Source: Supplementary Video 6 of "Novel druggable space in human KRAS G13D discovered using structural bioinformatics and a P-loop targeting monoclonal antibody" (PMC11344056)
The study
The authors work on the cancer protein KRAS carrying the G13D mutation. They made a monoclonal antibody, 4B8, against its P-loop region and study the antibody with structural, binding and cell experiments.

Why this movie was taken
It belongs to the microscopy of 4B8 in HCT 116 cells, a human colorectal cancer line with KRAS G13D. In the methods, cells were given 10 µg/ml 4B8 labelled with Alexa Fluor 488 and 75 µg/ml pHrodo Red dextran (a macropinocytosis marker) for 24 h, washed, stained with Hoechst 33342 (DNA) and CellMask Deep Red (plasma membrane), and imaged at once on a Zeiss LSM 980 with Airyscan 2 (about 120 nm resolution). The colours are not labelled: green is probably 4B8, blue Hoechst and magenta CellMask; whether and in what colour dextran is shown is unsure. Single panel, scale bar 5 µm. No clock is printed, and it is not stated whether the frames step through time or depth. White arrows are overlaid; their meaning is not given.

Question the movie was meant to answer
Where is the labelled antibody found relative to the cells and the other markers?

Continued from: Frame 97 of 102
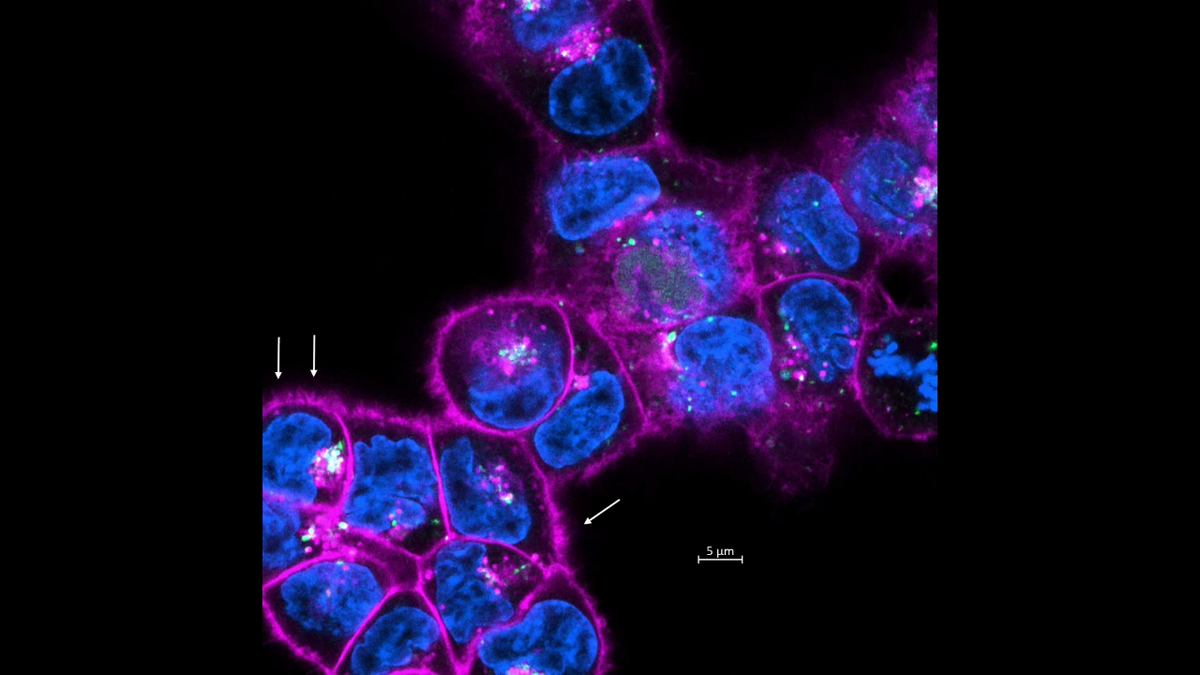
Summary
After 24 h with 4B8, these HCT 116 cells hold most visible antibody in vesicles, many clustered beside the nucleus among membrane-dye-positive compartments. In other cells, endocytosed fluid and antibody travel along microtubules toward juxtanuclear lysosomes; here the route in is already complete and unseen. No clock is printed, and the file holds 17 images, each shown for six frames, so times are frame numbers and speeds are unknown.

From frames 1 to 97, the cells keep their colony architecture while vesicles rearrange. The 4B8 in the lower-arrow cell's nuclear hollow rises by 25, halves at 31, recovers, and falls again at 73. The leftmost cell differs: its perinuclear 4B8 roughly doubles from 37 to 97, while field-wide signal stays level. Puncta also appear in a thin free-edge sheet by 61. Reversible transport fits much of this, but slight focal drift probably contributes, since nuclear folds sharpen around 43–61. There is no visible spread into the cytoplasm. The mitotic cell's chromosomes go from separate rods (1) to a band (73–97) without anaphase. The arrowed edges raise and lose loops, a dome and a lobe, each 2–3 µm across (1–61), with no antibody visibly captured.

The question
The movie answers this partly. Frames 1, 25, 49, 73 and 97 all show probable 4B8 inside cells, in puncta concentrated near nuclei, with little on the plasma membrane. Some puncta overlap CellMask-positive vesicles and others lie apart (clearest at 73 and 97). Nuclear antibody is not established: spots and streaks over nuclei come and go, and the persistent haze is unexplained. Dextran is probably not displayed here, so this movie cannot identify macropinosomes. In Supplementary Video 7, some probable 4B8 puncta overlap a separate signal, probably dextran, which fits shared fluid-phase entry but does not prove it. No lysosomal marker is named. One plane at this resolution cannot show a faint cytosolic pool or KRAS binding, and no uptake event was seen.

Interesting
1. A horseshoe-shaped haze about 12 by 9 µm persists within one nuclear outline, where Hoechst is roughly half that of the same nucleus elsewhere. It keeps its shape and dims by about a fifth. It could be a cytoplasmic pocket, an engulfed body, autofluorescence or nuclear antibody. I am sure it persists, not what it is. Z-stacks with lamin staining, plus unlabelled-antibody and isotype controls, would separate these.

2. The mitotic cell's 4B8 puncta stay mostly scattered, with one bright patch near its edge from 25, while most interphase neighbours cluster theirs. Vesicles may lose juxtanuclear positioning in mitosis, which would spread cargo between daughters. Confidence is moderate, from one cropped cell. Following many cells through division with lysosome and microtubule labels would test it.

3. Vesicles might occupy nuclear grooves and so mimic nuclear antibody. The lobed nucleus on the right shows a cleft from 43–49 where a faint line was already visible by 37; a folded lobe in the cell beside the leftmost one gathers 4B8 and dye puncta from 49; and the lower-left nucleus holds a line of vesicles at 61–73. In breast cancer and melanoma cells, late endosomes enter nuclear envelope invaginations (PMC5362417). Confidence is low to moderate, since focal drift could reveal existing folds. Fast volumetric imaging with an envelope marker would tell.

